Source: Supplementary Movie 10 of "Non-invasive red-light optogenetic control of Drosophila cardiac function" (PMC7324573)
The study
The authors express light-sensitive opsins in the heart of Drosophila, shine red light on the intact animal, and image the heart at the same time with optical coherence microscopy (OCM), a label-free method using near-infrared light.

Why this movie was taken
It belongs to the tests of pulsed red light on flies carrying the inhibitory opsin halorhodopsin (UAS-NpHR; 24B-GAL4), here a late pupa. Top: greyscale OCM cross-section of the heart region, labelled "Late pupa"; brightness is back-reflected light, not a fluorescent marker. Scale bars 20 µm on both axes. Bottom: a plot drawn as the movie plays, with "Dimension-Z (µm)" against time, 0 to 10 s. The black line is the heart dimension along depth, the red asterisk the current point, and the red line the light (raised = on). The 617 nm LED covers the whole heart tube; pulses are at 1 Hz with 70% duty cycle, with light-free periods before and after. OCM was acquired at about 130 frames/s; many movie frames are repeats.

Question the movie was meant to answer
How does the heart of an NpHR late pupa behave before, during and after a train of red-light pulses?

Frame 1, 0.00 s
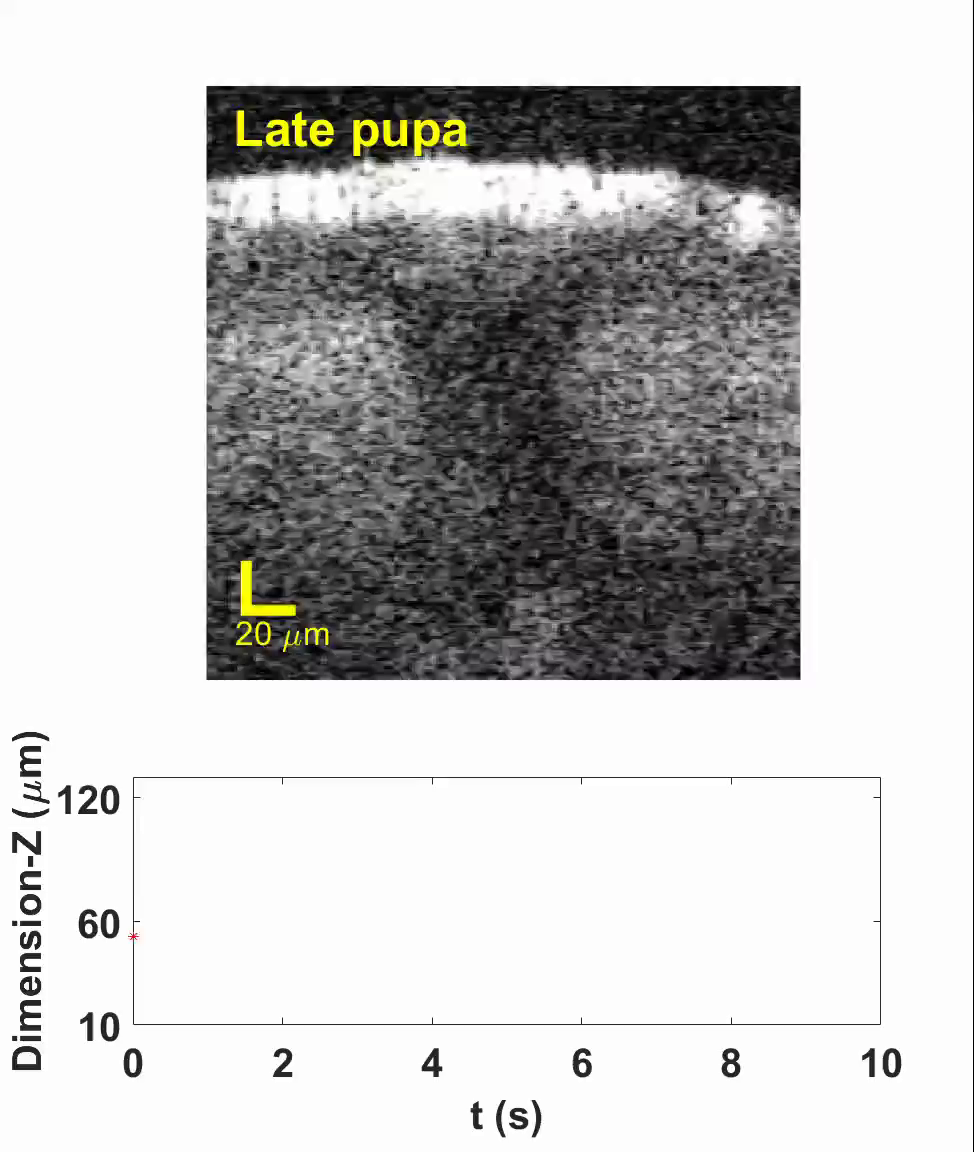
The heart here is the fly's dorsal vessel, a muscular tube just under the dorsal cuticle that pumps hemolymph through an open circulation. In the OCM section, the cuticle reflects strongly. The dark zone beneath it is where the heart lies, since hemolymph scatters little light, and the brighter tissue on either side is probably largely fat body.

The fly heartbeat is known to be myogenic. Pacemaker activity depolarizes the cardiomyocytes, calcium enters and is released from internal stores, and the wall contracts (systole) before relaxing and refilling (diastole). By the late pupa, metamorphosis has largely remodeled the larval heart into its adult form.

24B-GAL4 drives NpHR in muscle, including the heart. Red light makes this pump carry chloride into the cell, which should hyperpolarize the membrane and hold it below the threshold for contraction. With 0.7 s of light and 0.3 s of dark in each cycle, the experiment asks whether the heart stops in each pulse, whether it can beat in the gaps, and how quickly its own rhythm returns afterwards.

The heart is still in the light-free baseline, with a depth dimension of about 53 µm. One point cannot show whether it is contracting, filling or resting, and the wall is hard to resolve through the speckle.

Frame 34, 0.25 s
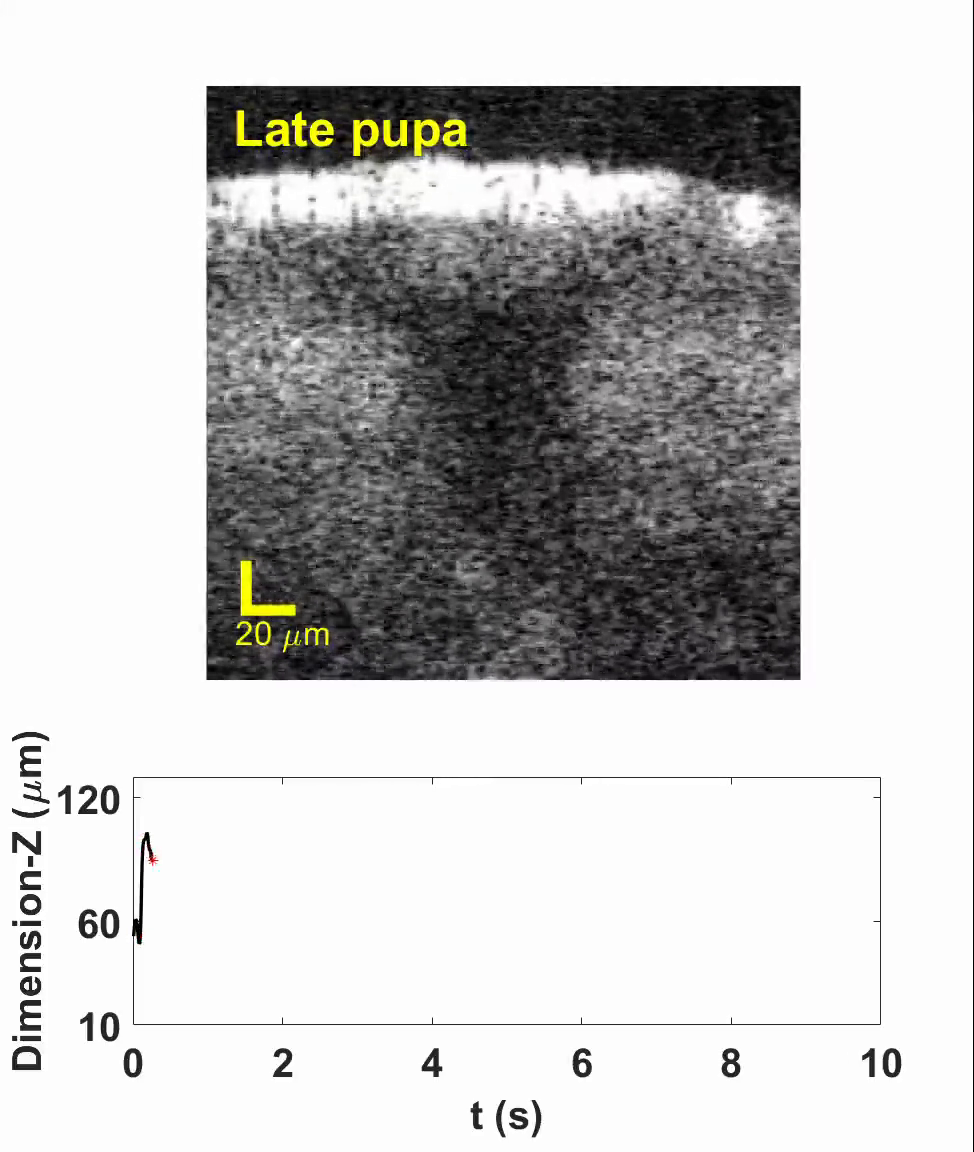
The heart relaxes and refills on its own in the dark, so the opening point at about 53 µm was probably in or near systole. Its depth dimension hovers at 50 to 60 µm for roughly 0.1 s, then nearly doubles to about 100 µm within some tens of milliseconds, before easing back to about 90 µm. The lumen also looks darker and more continuous beneath the cuticle, as expected if it holds more weakly scattering hemolymph, although its deep border is still blurred by speckle.

Such rapid opening probably reflects calcium being cleared from the cardiomyocytes, largely by SERCA pumping it back into the sarcoplasmic reticulum, so that cross-bridges release. Elastic recoil and the suspending alary muscles can then pull the wall outward, drawing hemolymph in through the ostia. The small narrowing since the peak could be the next contraction beginning or just the filled wall settling. With no light trace yet, NpHR plays no part in this change.

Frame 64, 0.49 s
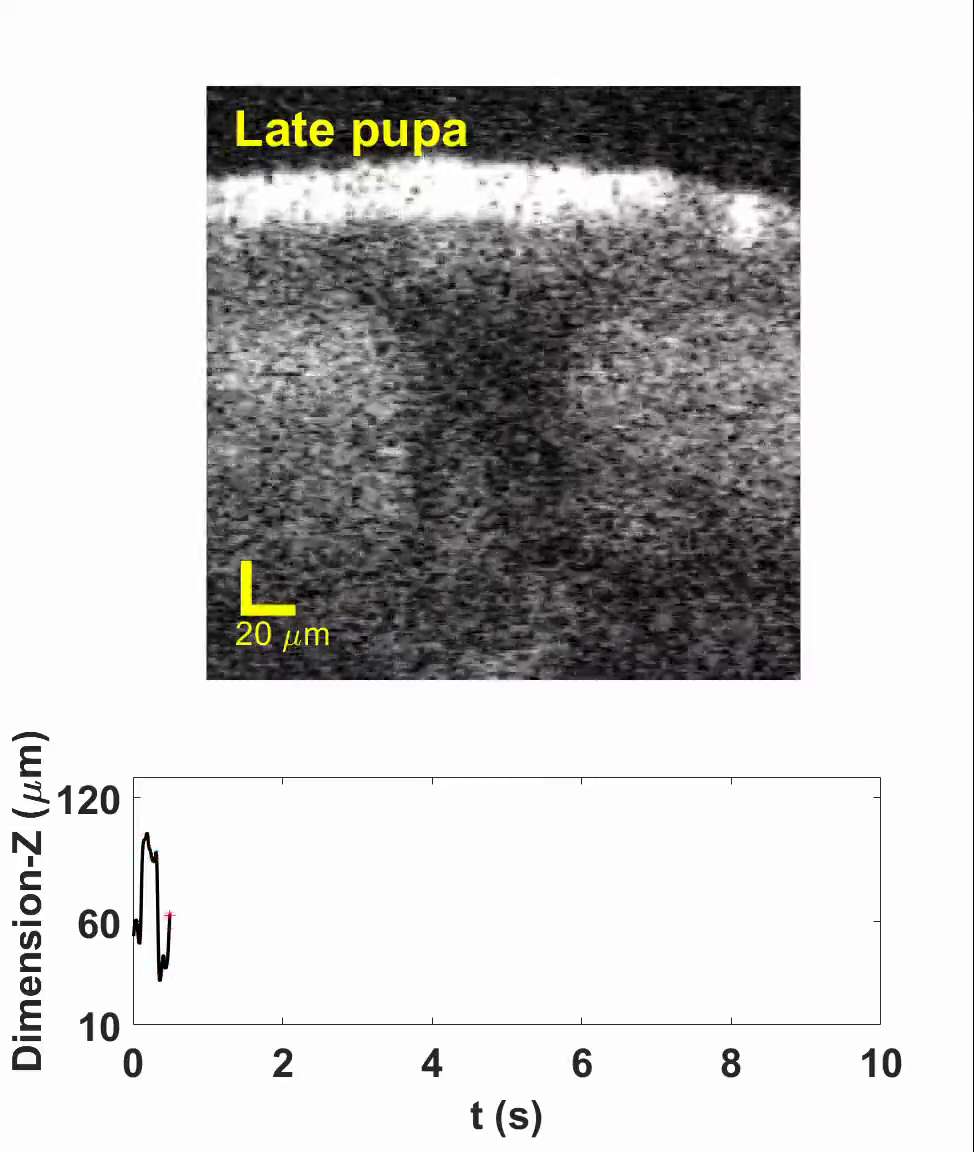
The heart completes a spontaneous contraction in the dark and is already reopening. The filled wall held at about 90 µm or slightly above until just after 0.3 s, so the small earlier dip was settling or measurement noise, not the start of systole. The tube then shortened in depth to just over 30 µm within about 50 ms, stayed at roughly 30 to 45 µm for about 0.1 s, and has sprung back past 60 µm.

So steep a collapse suggests that the cardiomyocytes along this section were excited almost together, with calcium engaging their circumferential myofibrils to expel hemolymph. The short hold probably lasts until calcium is cleared. The dark zone loses contrast but doesn't collapse to match, so it probably includes hemolymph or shadow outside the lumen.

The two openings are about 0.37 s apart, suggesting roughly 2.5 to 3 beats per second. If that holds, a 0.7 s pulse would span about two beats and a 0.3 s gap less than one.

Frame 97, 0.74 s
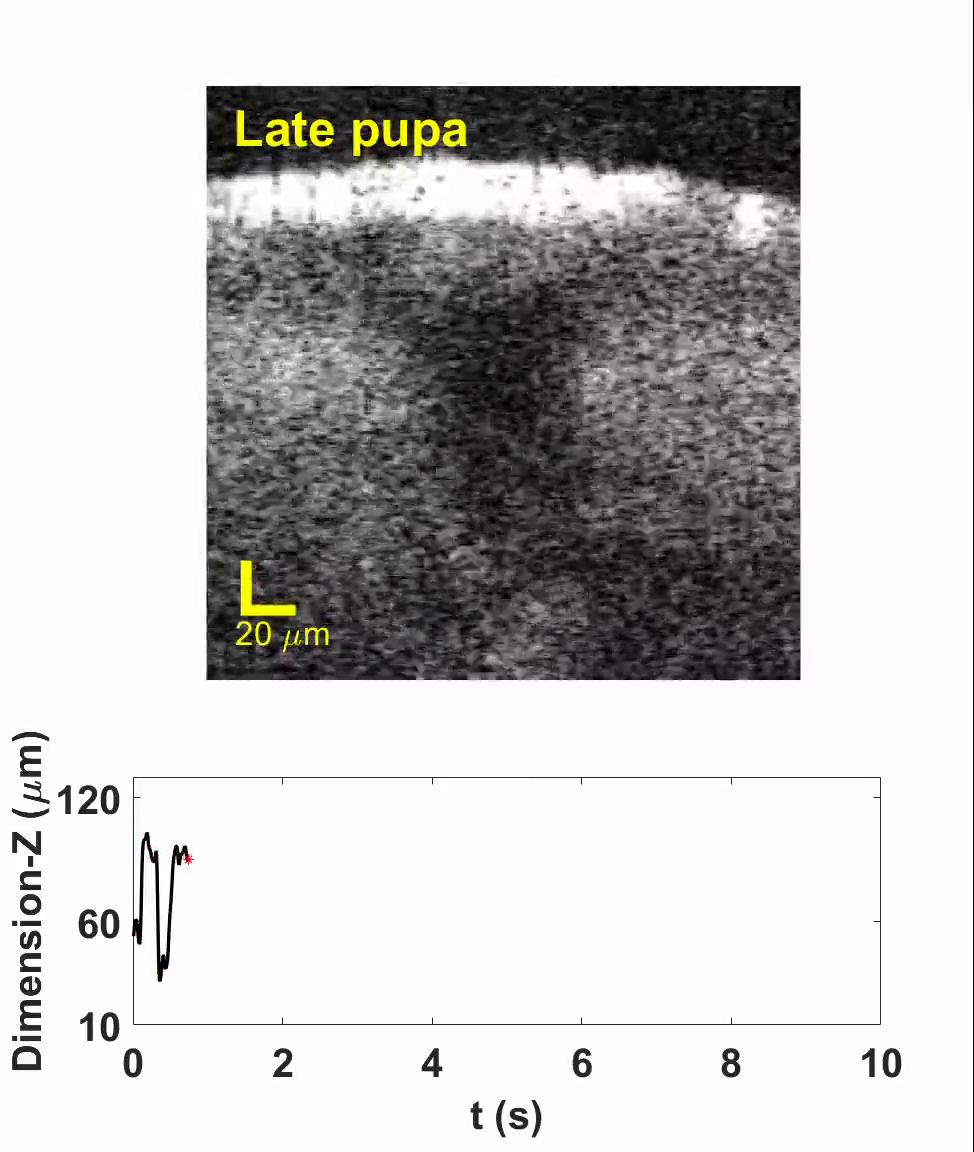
The heart has refilled and is resting in diastole, still in the dark. Its depth dimension rises from about 62 µm to nearly 90 µm within some 50 ms, reaches about 96 µm by 0.57 s, then stays between roughly 88 and 96 µm. The fast filling ends at nearly the size of the previous diastole, which suggests that passive limits, such as wall elasticity and the pull of the alary muscles, set the end point. The ripples on the plateau are no bigger than those in the last one, so I wouldn't read them as weak beats.

During this hold, cytosolic calcium is presumably low while the pacemaker cells drift back toward threshold. That waiting time is the phase NpHR's chloride current should prolong.

The last contraction began near 0.32 s and none has followed by 0.74 s, so this cycle already exceeds 0.4 s; my earlier 2.5 to 3 beats per second was too fast for it, and the rhythm may be slower or somewhat irregular.

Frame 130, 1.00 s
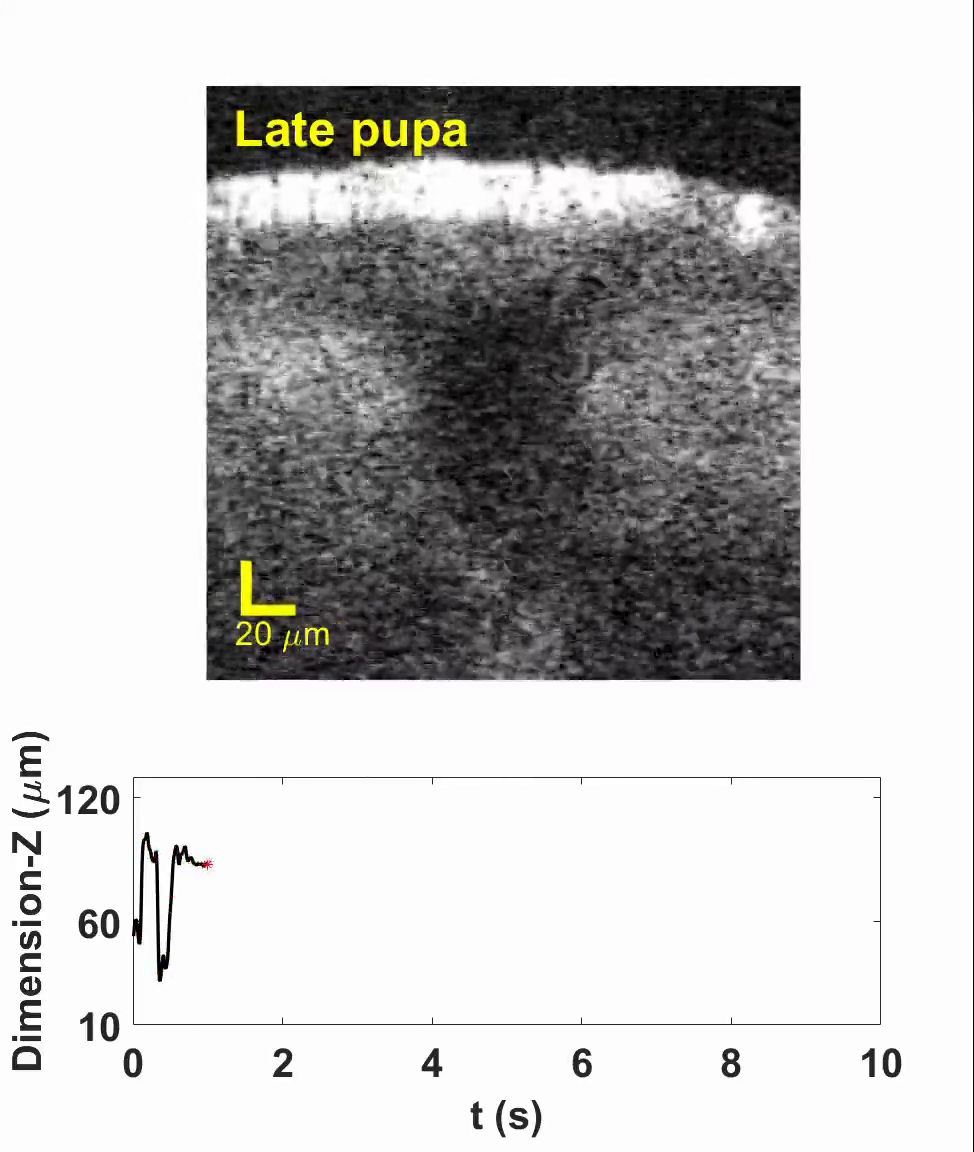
The heart stays in diastole throughout this interval, pausing without any visible light pulse. Its depth dimension settles from about 90 µm to 88 µm and then runs almost flat, and the dark zone between the brighter flanking tissues keeps its form. The fading ripples suggest a filled wall coming to mechanical rest, with elastic recoil, alary muscle pull and hemolymph pressure in balance and little cross-bridge tension left.

About 0.68 s has now passed since the last contraction began, and the tube has been filled for nearly 0.5 s, against roughly 0.2 s in the previous diastole. The pacemaker is therefore irregular at this stage, probably because its cells take a variable time to reach threshold, though a pause in the signal reaching this section would look the same.

This matters for the test: since the unlit heart can rest this long, one quiet 0.7 s pulse would be weak evidence for NpHR. Silence repeatedly locked to the light would be stronger.

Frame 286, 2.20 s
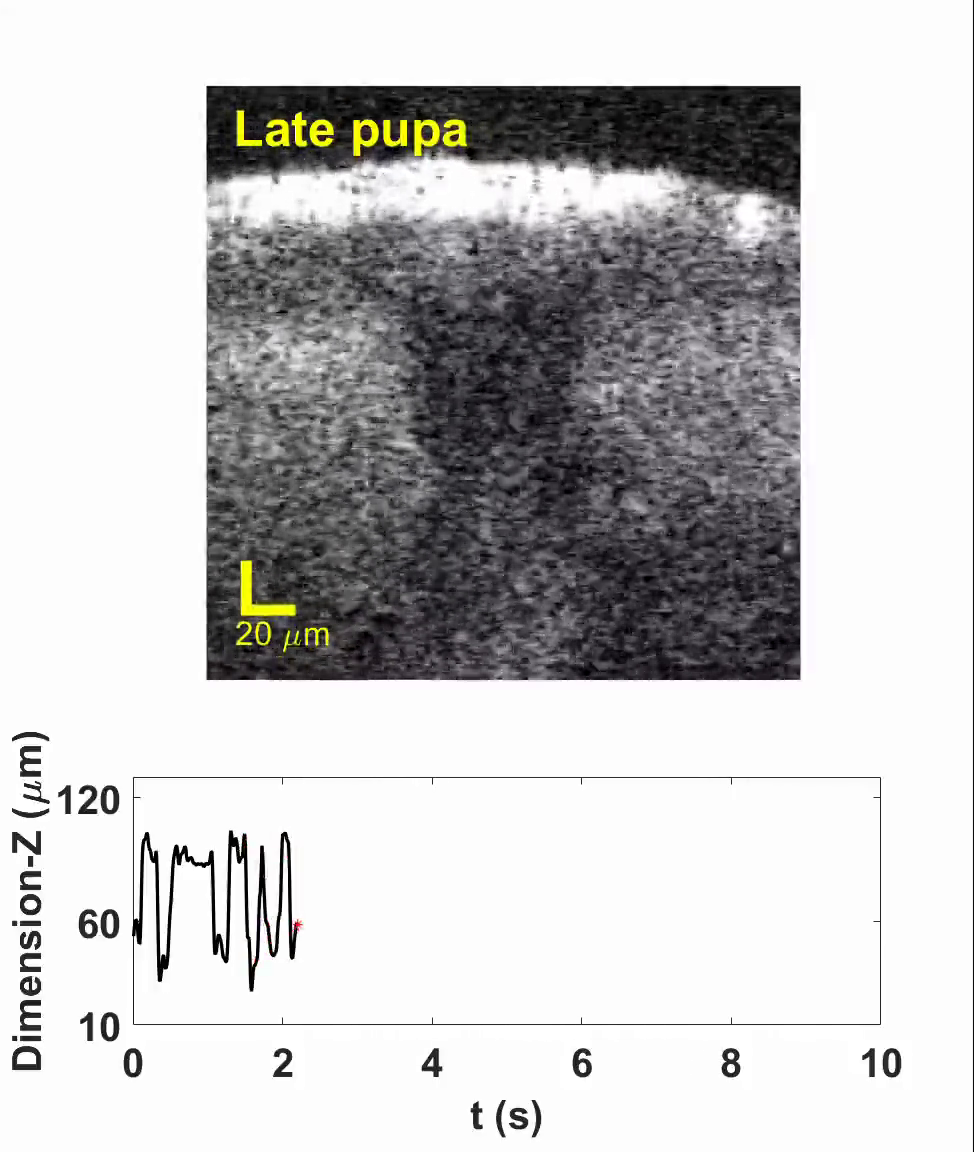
The heart ends its pause by itself and beats in quick, uneven succession, still with no light trace. It contracts at about 1.05, 1.5, 1.74 and 2.08 s, so the intervals run from roughly 0.25 to 0.45 s, against about 0.73 s across the pause. That is about 3 beats per second once beating resumes, or a little over 2 if the pause since 0.32 s is averaged in.

Most of the shortening is in diastole: the filled hold shrinks to about 0.2 s, then to a momentary peak near 1.72 s. The tube still opens to 95 to 103 µm each time, so filling is fast enough to complete without a long rest. Systolic size varies more, from about 27 to 45 µm, perhaps because calcium release or wall tracing varies between beats.

The cardiomyocytes evidently remained excitable during the pause, favoring variable pacemaker timing or patchy conduction over failing muscle. At 2.20 s the wall has rebounded only part-way, to about 58 µm. NpHR will thus be tested against an active but irregular baseline.

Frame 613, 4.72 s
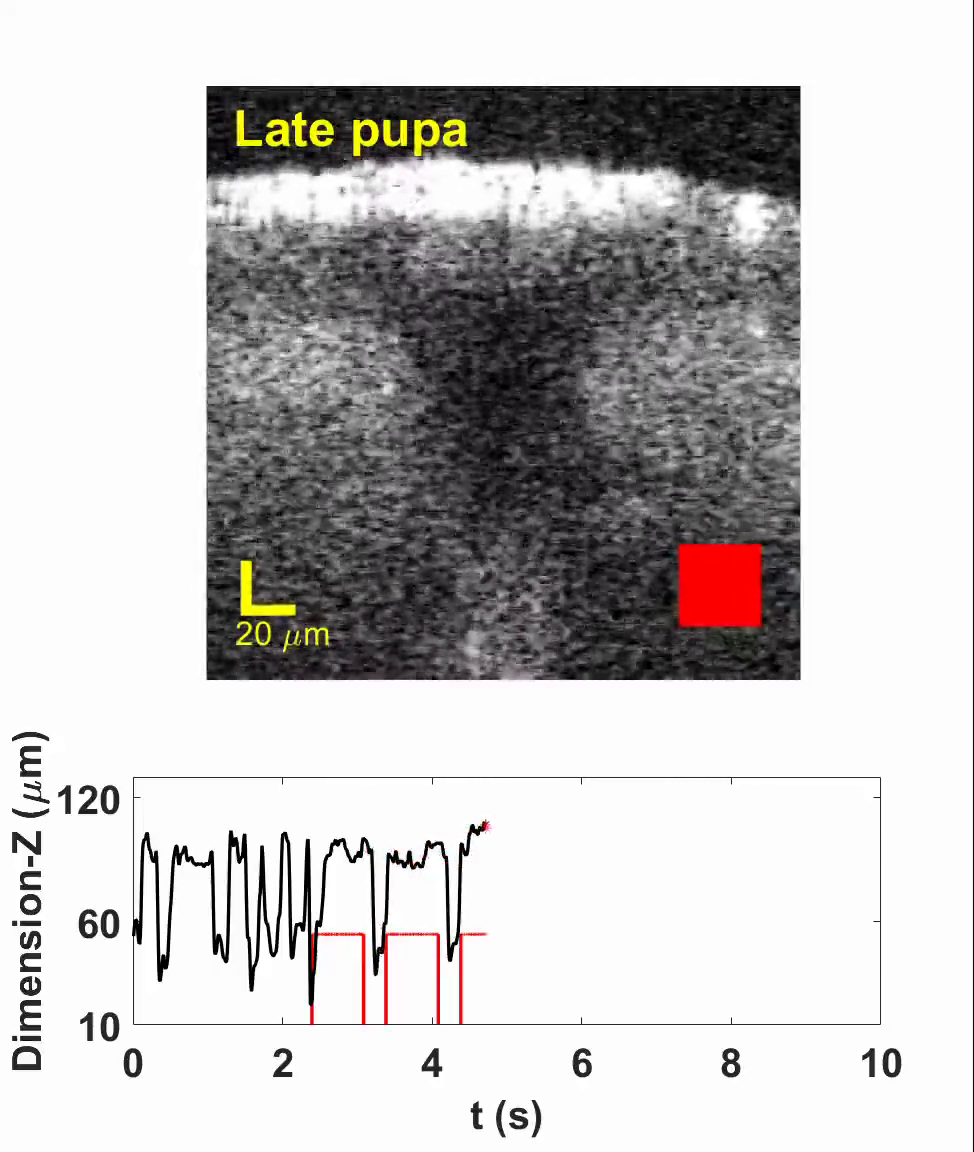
The heart now follows the light, staying relaxed through the pulses and beating once in each dark gap. Before the light it paused part-open, opened briefly to about 100 µm and contracted again from about 2.35 s, so it was already narrowing, to about 20 µm, as the first pulse began near 2.38 s. Yet it refilled under light. That fits NpHR blocking the next excitation without stopping a contraction already under way. The filled tube then holds at about 86 to 100 µm through the rest of that pulse and the second one.

Each contraction starts about 0.1 s after light-off, reaching about 35 µm near 3.24 s and 42 µm near 4.23 s. Chloride pumping should stop within milliseconds, so the delay is probably the pacemaker climbing to threshold, perhaps helped by rebound excitation. The wall starts to reopen before the light returns near 4.38 s, so relaxation begins on its own, although its fastest part falls so close to light-on that light could be helping to finish it.

Two silent pulses, each followed by a prompt beat, make a chance pause less likely. The third pulse is also quiet so far, at about 105 µm, possibly reflecting fuller relaxation.

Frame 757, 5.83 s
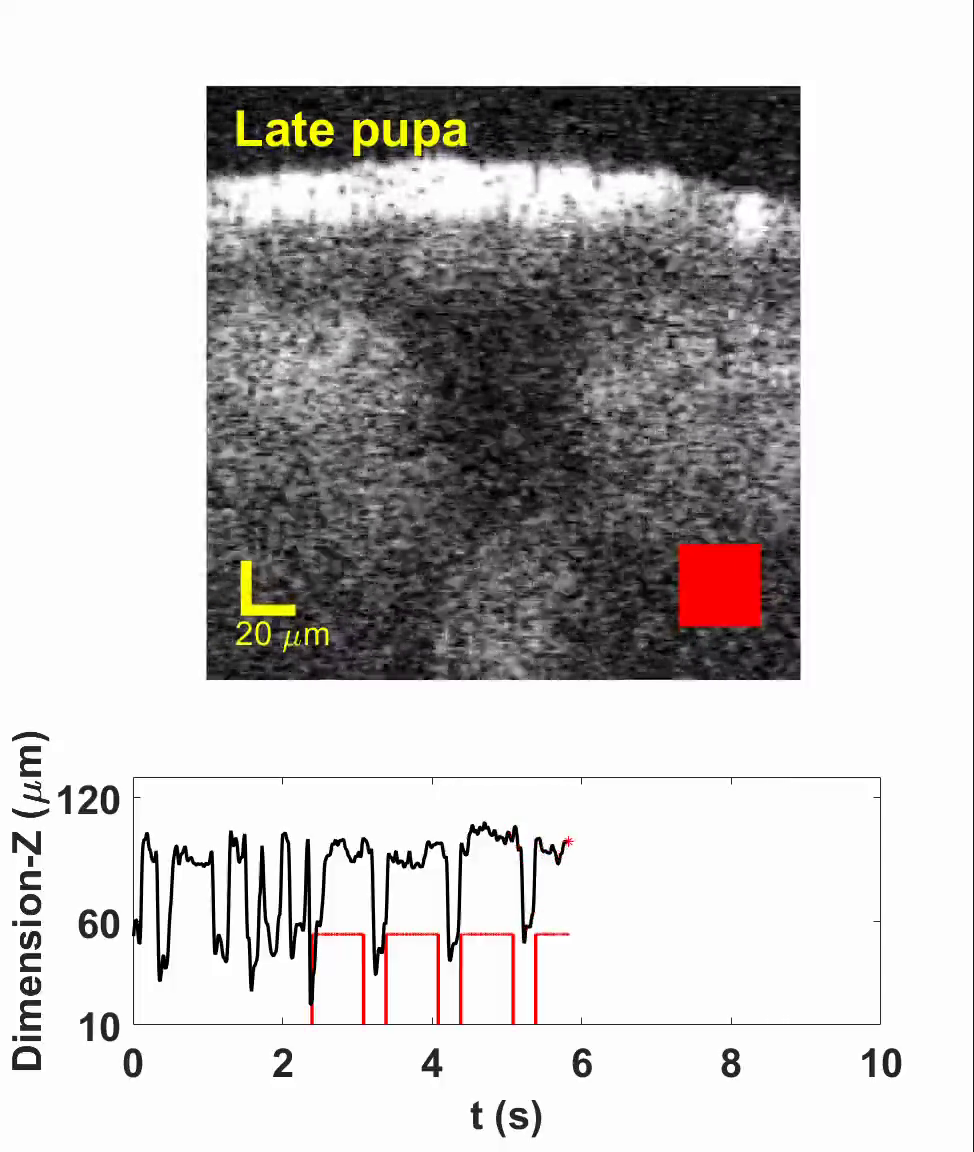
The heart repeats the cycle a third time, resting through the light and contracting once in the dark gap. It stays filled, mostly near 100 to 107 µm, until the pulse ends near 5.09 s, then narrows to about 50 µm by roughly 5.24 s, when the dark zone also becomes narrower and less distinct. Reopening is well under way before light returns near 5.38 s, so this beat ends on its own.

Contractions now come almost exactly 1 s apart, in contrast to the uneven baseline. This fits NpHR repeatedly holding the cardiomyocytes or pacemaker below threshold, then releasing them together, though this movie has no opsin-free control for direct light effects.

Systolic size has risen over the three gaps, from about 35 to 42 to 50 µm, so emptying may be less complete. Because the excursion stays near 54 to 60 µm, though, clear weakening isn't established. The fourth pulse is quiet so far, with the tube back near 88 to 100 µm, so the earlier hint of fuller relaxation was not sustained.

